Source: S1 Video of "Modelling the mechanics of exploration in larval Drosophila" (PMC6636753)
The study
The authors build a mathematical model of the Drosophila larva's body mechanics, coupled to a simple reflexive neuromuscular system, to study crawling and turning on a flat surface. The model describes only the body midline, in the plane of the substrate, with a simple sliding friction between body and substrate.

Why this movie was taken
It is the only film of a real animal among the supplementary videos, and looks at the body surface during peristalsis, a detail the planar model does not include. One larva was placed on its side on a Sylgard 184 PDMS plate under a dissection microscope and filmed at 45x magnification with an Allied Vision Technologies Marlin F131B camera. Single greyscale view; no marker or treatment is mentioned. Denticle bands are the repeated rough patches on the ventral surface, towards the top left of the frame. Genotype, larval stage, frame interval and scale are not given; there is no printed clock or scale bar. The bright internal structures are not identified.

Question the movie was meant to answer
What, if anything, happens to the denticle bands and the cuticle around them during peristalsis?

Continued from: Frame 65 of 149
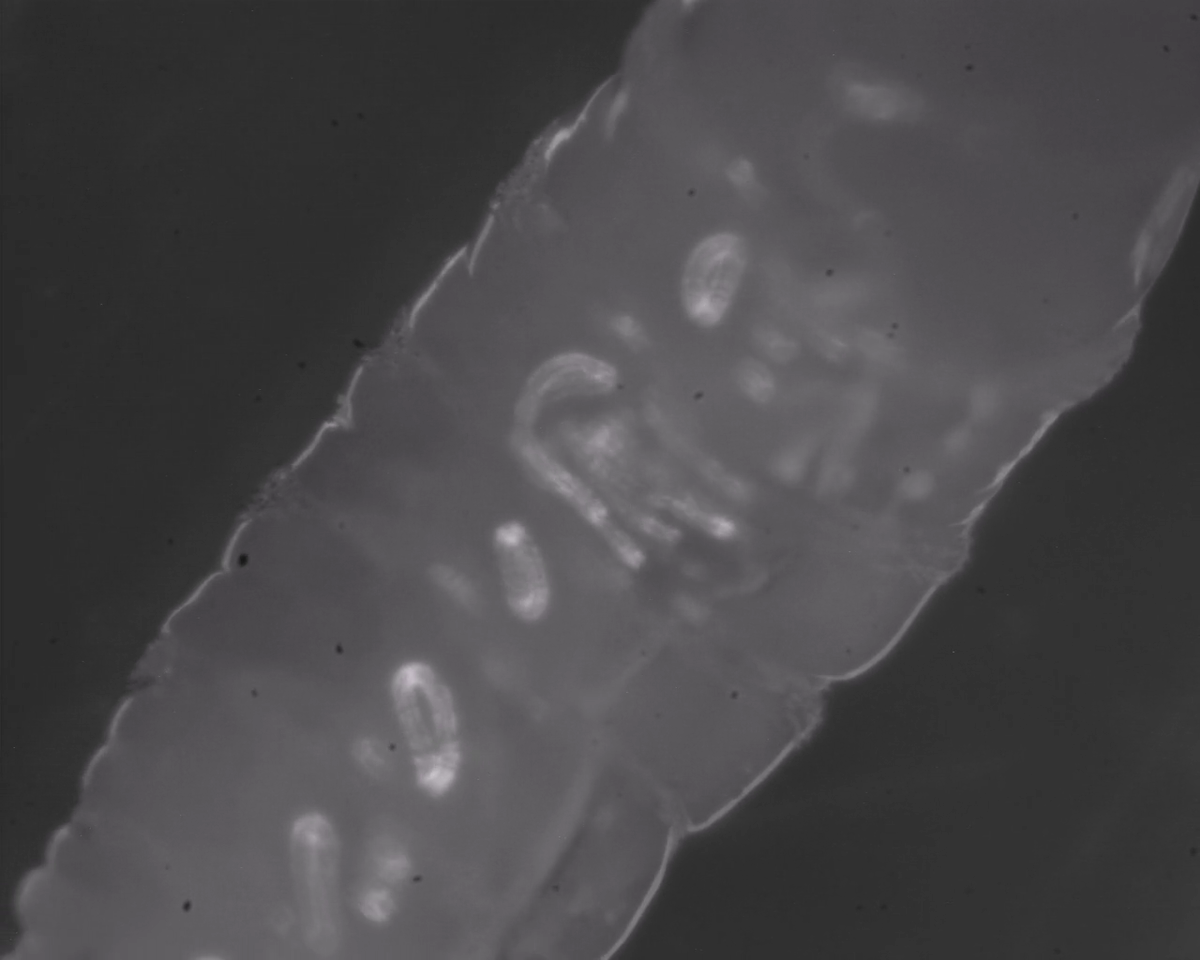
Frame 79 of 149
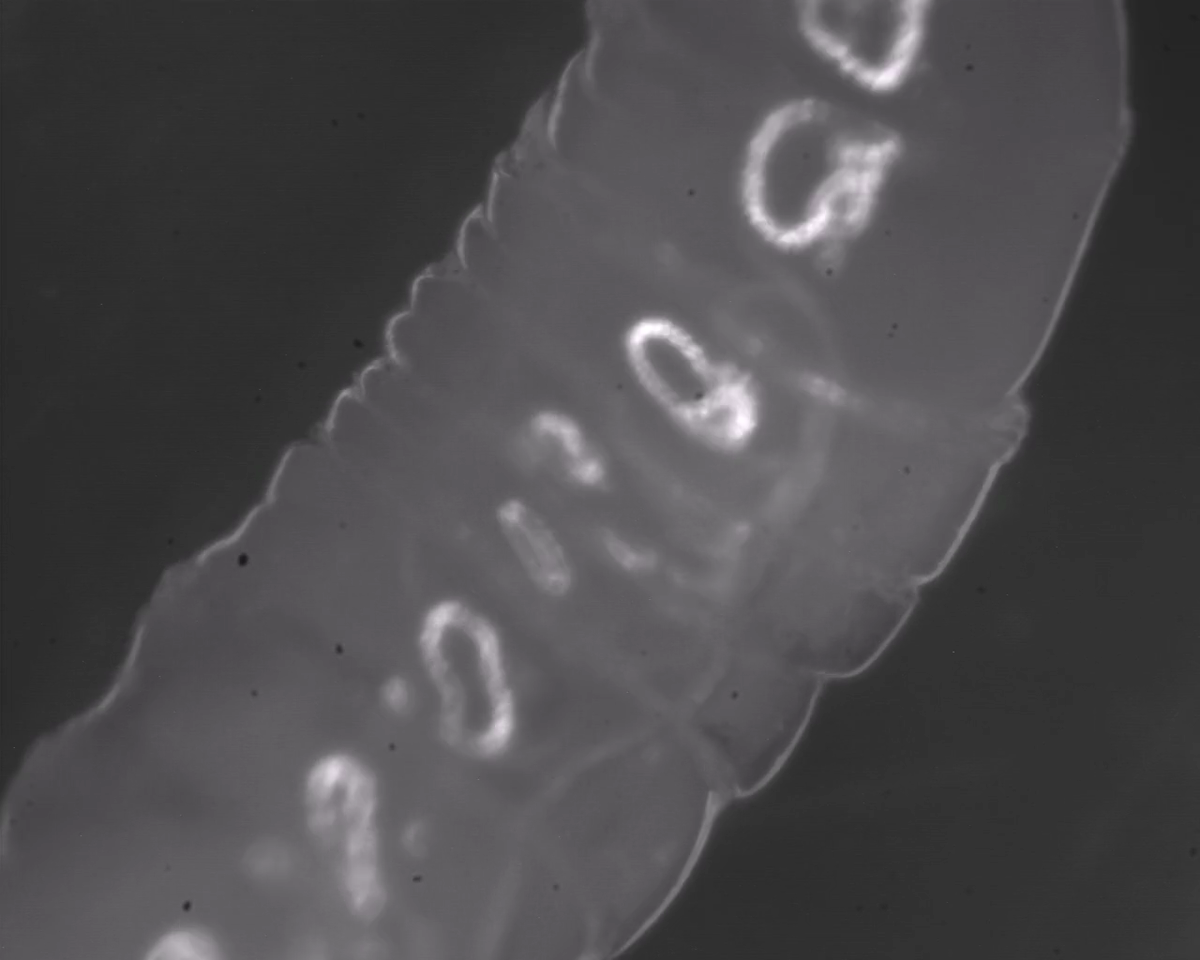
A second contraction sweeps from the narrower end through the mid-body toward the broader end, and the ventral cuticle folds as before, band by band. Rounded bulges spread forward steadily. The rear mid-body denticle band narrows to a cleft between two scallops by about frame 76, and the next band forward closes by frames 78-79, so the bands are again tucked in from rear to front. Behind the wave, the wall reopens into long, smooth arcs, probably as muscles relax and haemolymph pressure refills those segments. Mid-body dorsal segments shorten by roughly a fifth to a quarter, showing that shortening includes that side too.

The viscera repeat their sequence: loops advance early, most clearly toward the rear, then slip back as the front body wall is pulled toward the contraction. A piston-like lead may therefore belong only to each wave's opening phase. In the last step, to frame 79, the whole body changes at once, which probably means the recording missed a few frames; the sudden front scalloping and the large loops appearing near the broader end need not be faster than in the first wave.

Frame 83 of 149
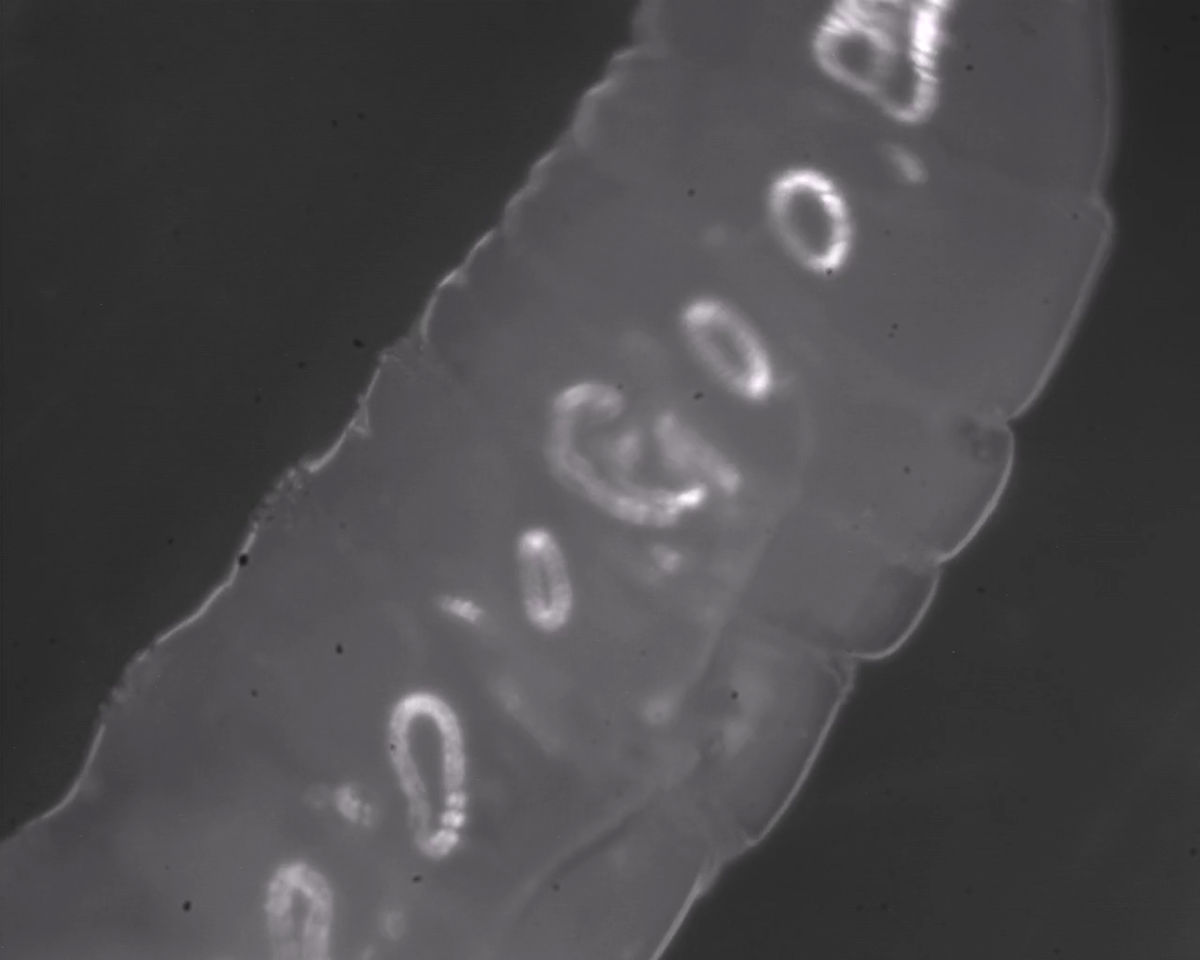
The second contraction moves on toward the broader end, and the ventral cuticle behind it rolls out again. Denticle bands return to the mid-body profile as rough patches between smoother, lengthening arcs, first nearer the narrower end and then farther forward. The same order followed the first wave, so tucking and release seem to be a repeatable part of peristalsis, with muscle relaxation and haemolymph pressure probably driving the release. The front folds flatten mostly at the very end and look softer, so slight roll or defocus may add to that change.

The dorsal wall shows the wave in three neighbouring segments: the leading one shortens by about a third, the next hardly changes, and the one behind lengthens by about two-fifths. Ventral opening therefore again precedes dorsal re-extension nearby.

The viscera crowd together as before: the front ring is drawn back, the loop behind it moves forward, and the rear loops slide toward the narrower end. The widening C-shaped loop and the ring's separation from its side tube probably reflect tilt through focus, not gut contraction.

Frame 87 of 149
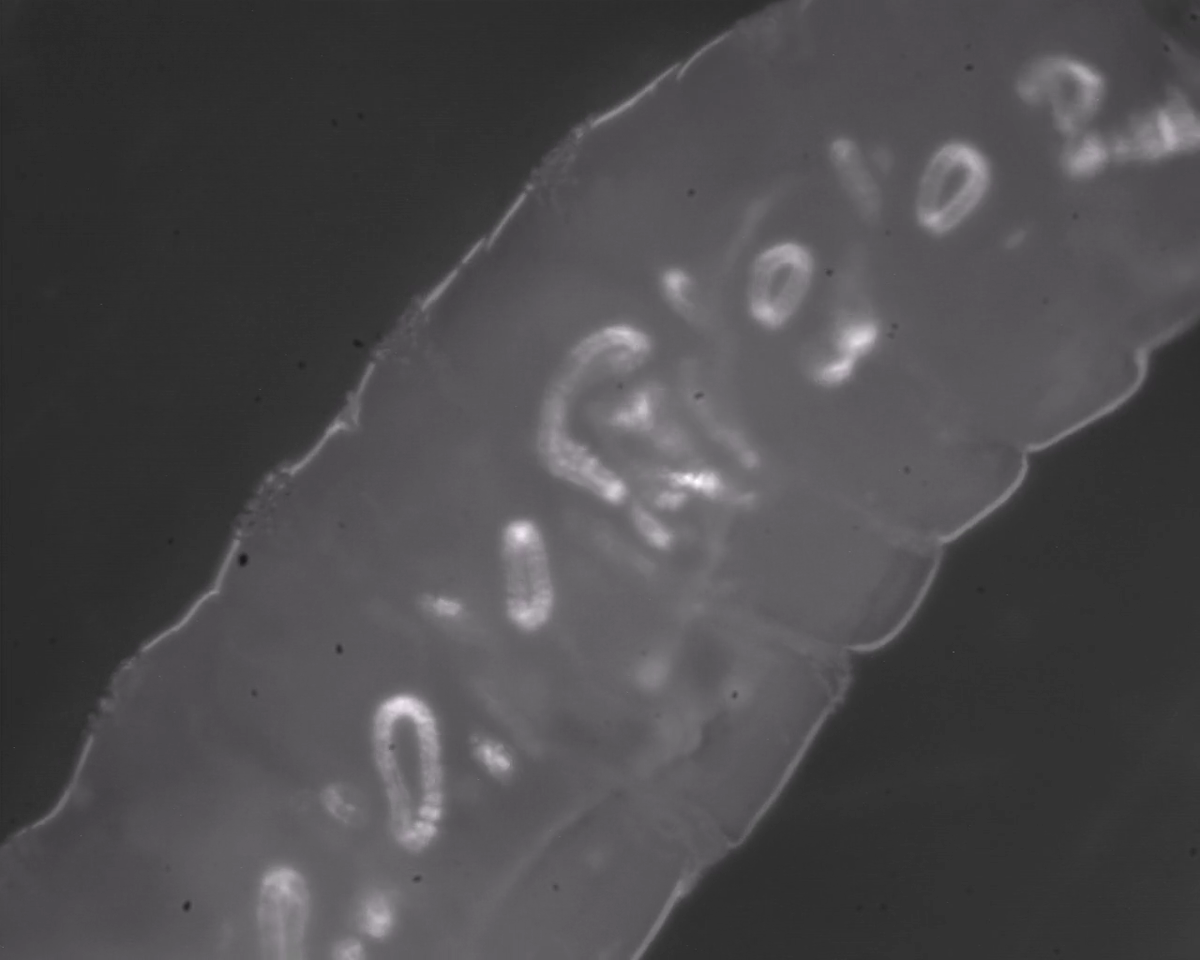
The second wave is leaving the ventral side, while the dorsal wall near the broader end is still shortening, so the front of the larva curls dorsally. Ventral scallops there open progressively into long arcs, and another rough denticle patch emerges between smooth stretches. These edges are now crisp, so the earlier flattening was real unrolling, not just defocus. Thin flaps still overhang some borders. The leading dorsal segment shortens by about a third and the next by a fifth, while the one behind lengthens by roughly a tenth. Longitudinal muscles are probably still active dorsally after ventral ones relax. The first wave ended with the same swing, though denticle grip is probably missing in this posture.

The front internal loops travel forward and dorsally and rotate with the bend, easing their crowding, while mid-body and rear loops barely move. Their ridged texture, and a cross-banded tube appearing at the front, would also fit air-filled tracheae, so the earlier readings of these loops as gut or viscera are uncertain.

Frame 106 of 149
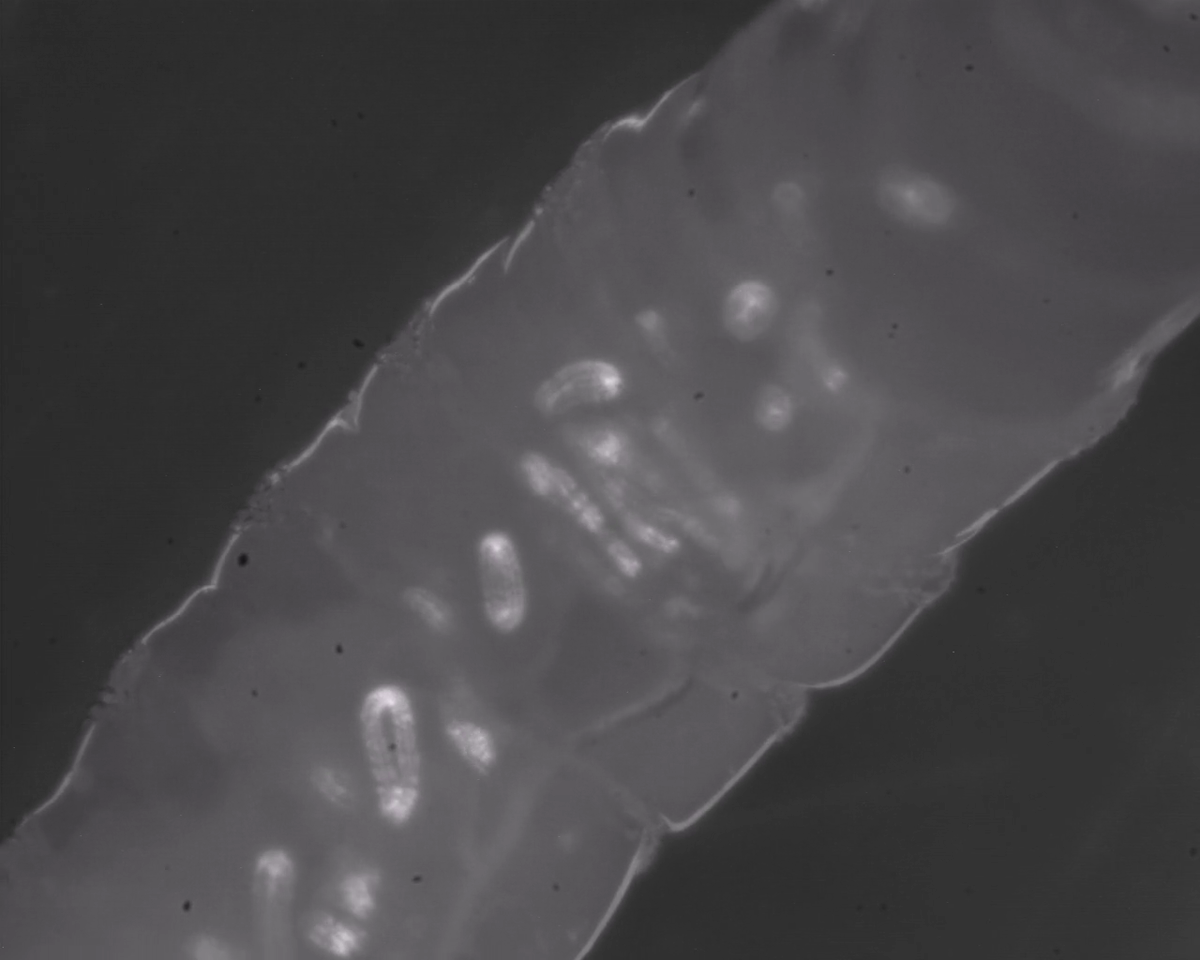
The second wave has passed, and the dorsal wall re-extends, so the front of the larva uncurls and swings back ventrally. Most of this happens early; then the body nearly holds still. The short, bulging dorsal segments near the broader end flatten, one lengthening by nearly half, while the segment behind gives up about a fifth of its length. The dorsal longitudinal muscles are probably relaxing, with haemolymph pressure and elastic cuticle restoring length.

The mid-body denticle bands stay exposed and almost fixed, but the ventral wall near the broader end folds again slightly, with small flaps beside rough relief, much like those seen at rest before. Ventral cuticle can therefore fold without a full wave: it may settle into standing folds as straightening leaves the ventral side slack, or a mild ventral contraction could do the same.

The C-shaped loop appears to split and the front rings fill in and blur, probably from tilt through focus. The front loops slip back, pause, then creep forward late, while the rear loops stay put, so no new wave is evident yet.

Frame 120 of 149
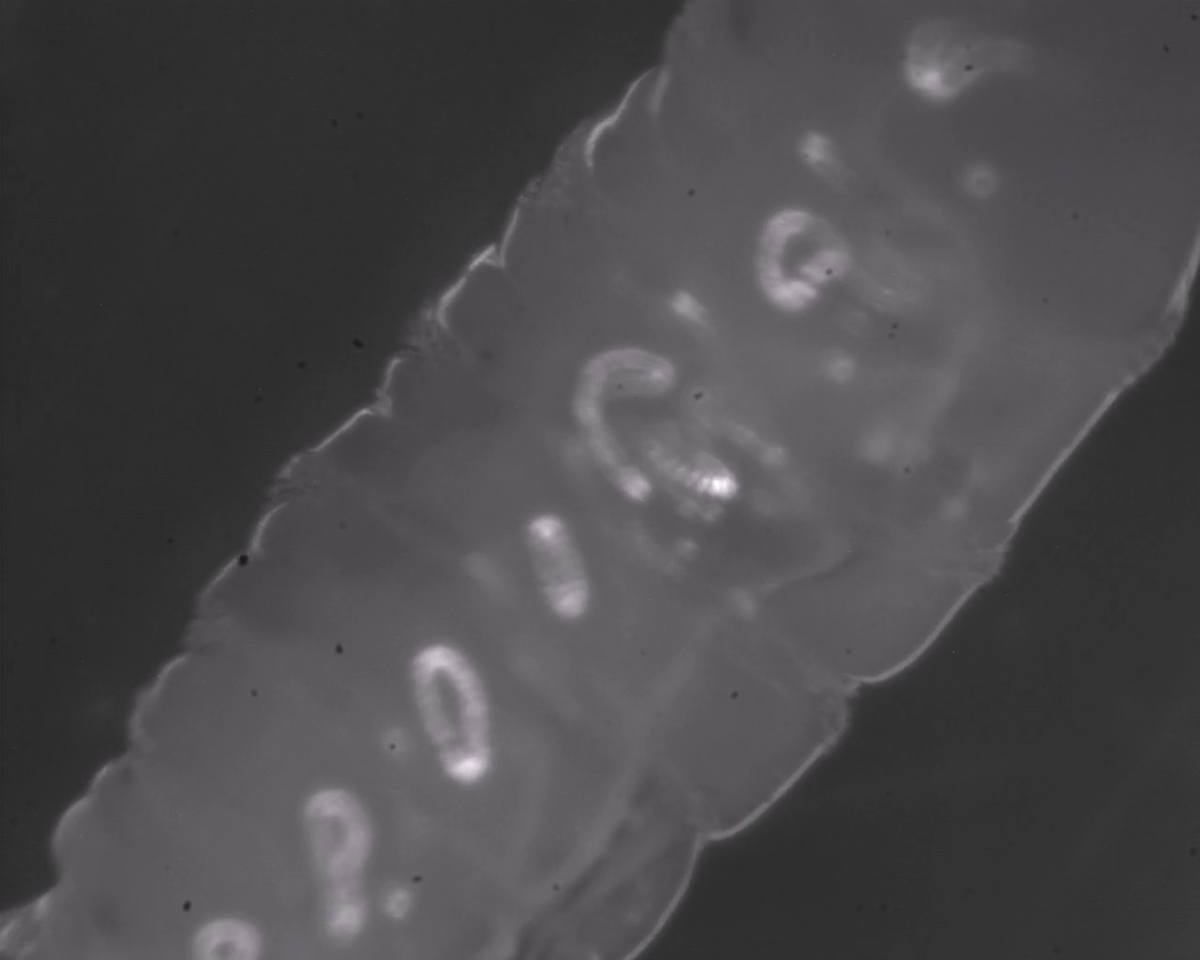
A third wave is starting at the narrower end. The larva first stays nearly still except at the front, where the body and its loops continue to straighten and creep forward, probably as relaxed segments refill. Then, late in the interval, the rear ventral wall draws inward into short, scalloped folds and the rear loops surge forward.

Those loops travel roughly twice as far as nearby dorsal creases and mid-body denticle bands, as at the first wave's start. This strengthens the case for an internal lead confined to each wave's opening phase. Contracting muscles probably push contents and haemolymph forward while body wall ahead is still relaxed: the dorsal segments there keep their length or gain slightly. Mid-body denticle relief remains visible, but the cuticle beside it now bulges and overlaps more, so folding seems to begin there before bands disappear from profile.

The broken C-shaped loop becomes continuous again, confirming that its split was tilt through focus. Its cross-banded neighbour still fits trachea, though identity remains unproven.

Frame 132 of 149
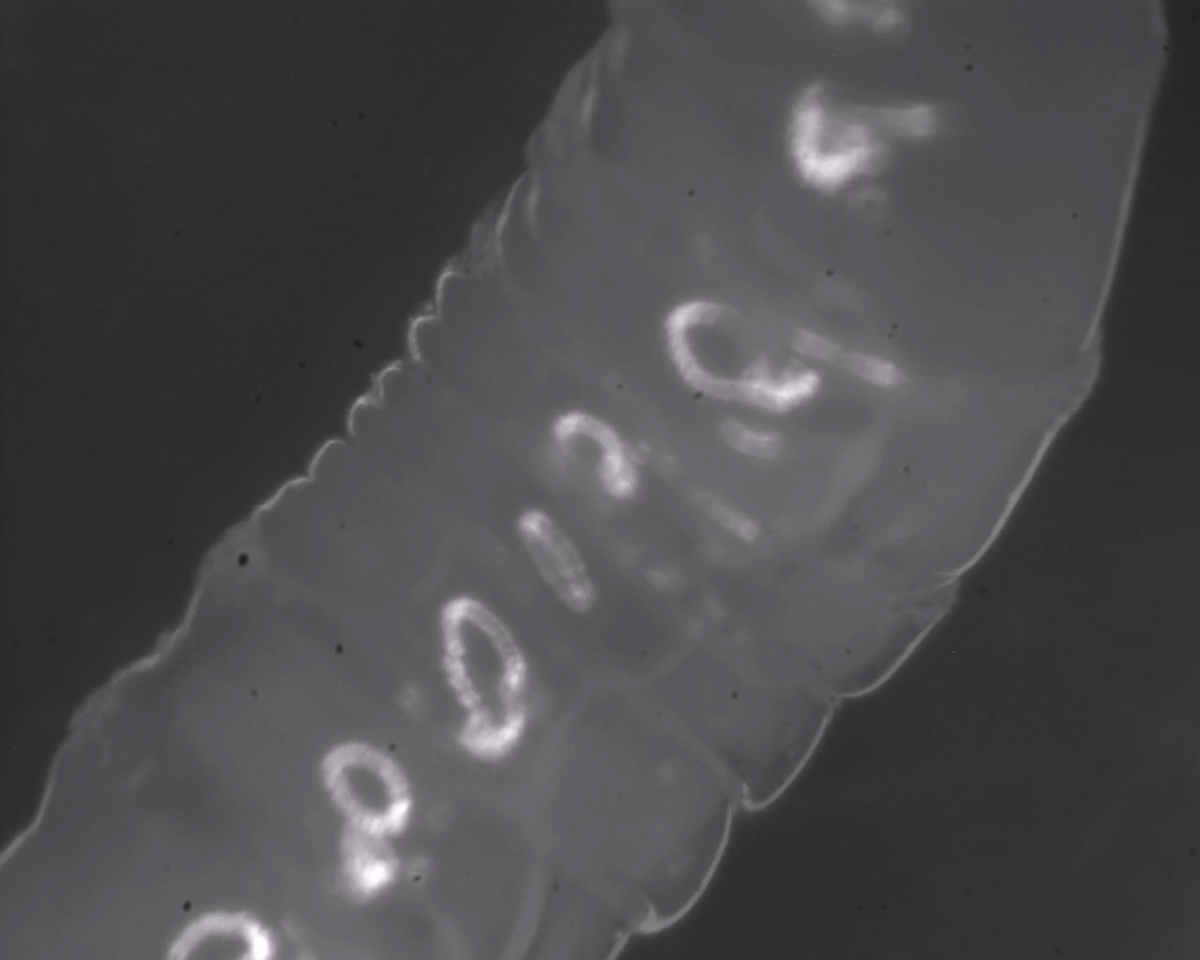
The third contraction enters the mid-body, and the ventral cuticle buckles as in the first two waves. Mid-body bulges tighten into a row of short scallops, and the denticle bands close between them in turn: the rear mid-body band is a cleft by about frame 128, the next by frame 132. Toward the narrower end, the wall reopens into long, smooth arcs, mostly late in the interval, probably as relaxing segments refill with haemolymph.

On the dorsal side, one mid-body segment shortens by about a quarter and the next one forward by about half as much, so contraction is graded along the body, as expected of a travelling wave. The front is drawn backward at an accelerating pace, and its dorsal wall swings inward.

The rear loops first advance, then slip back and spread apart, while the front loops retreat and crowd. Their spacing thus follows local body-wall shortening. That regular behaviour would suit segmentally repeated tracheae tethered to the wall better than free gut, but does not settle their identity. The C-shaped loop passes through a closed ring to a hook, probably by tilting through focus.

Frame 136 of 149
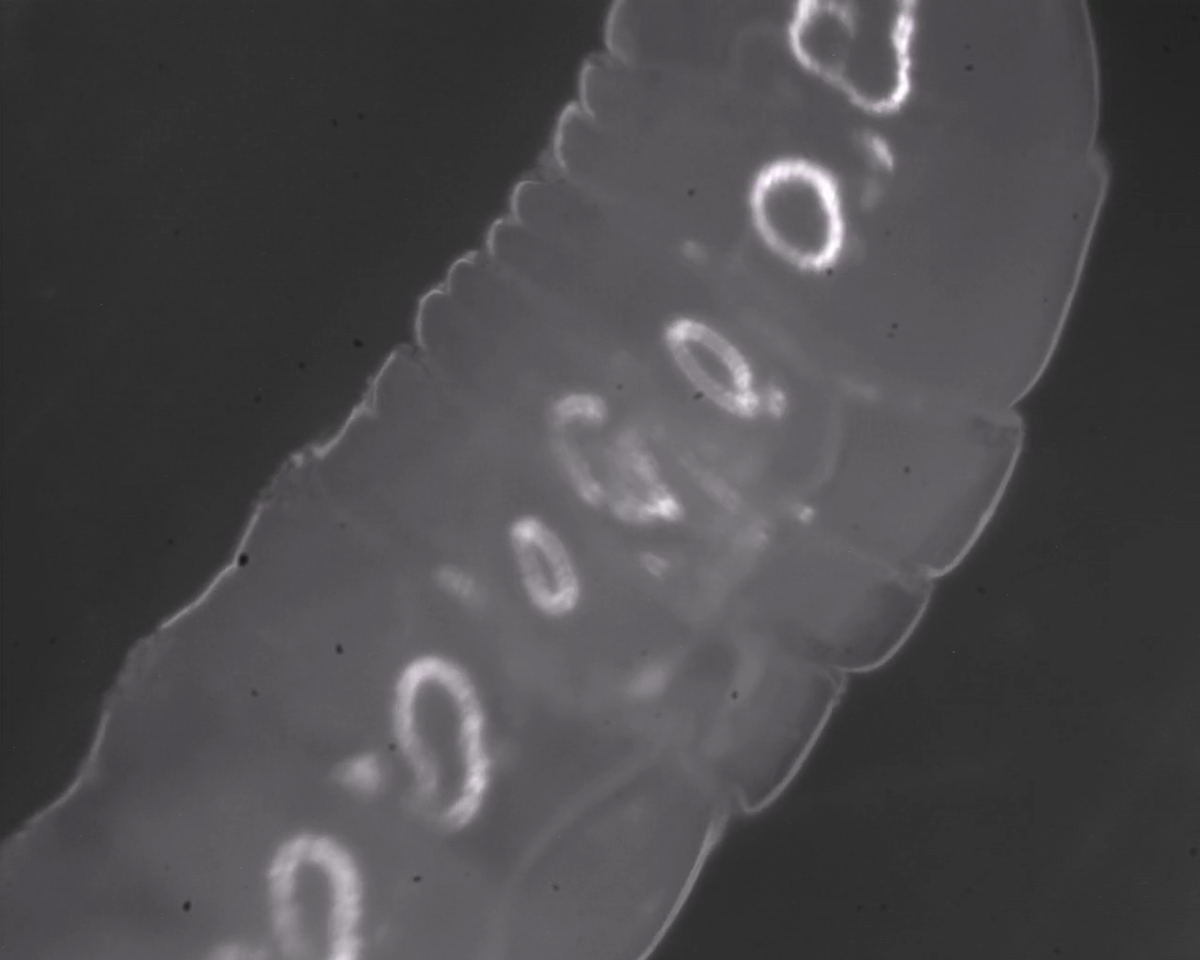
The third contraction advances toward the broader end, and the ventral cuticle folds ahead as it releases behind. Front ventral wall that had shown only soft, oblique creases now stands in crisp scallops with little denticle relief. Farther back, the rearmost scallops open into long arcs and the rear mid-body band returns to the profile while the next band is still a narrow cleft, so a third wave repeats tucking and release, probably as muscles shorten and then relax under haemolymph pressure.

The dorsal wall shows both sides of the wave: the leading segment and the next each shorten by roughly a fifth to a quarter, while the one behind regains about a fifth. The border ahead of the leading segment is drawn backward and notches deeply, so dorsal cuticle buckles too.

The front loops crowd by about a quarter while the rear ones slide back and separate by a similar fraction. This match with local wall strain strengthens the case for tethered, segmentally repeated structures such as tracheae. The front hook's closing into a ring probably reflects tilt.

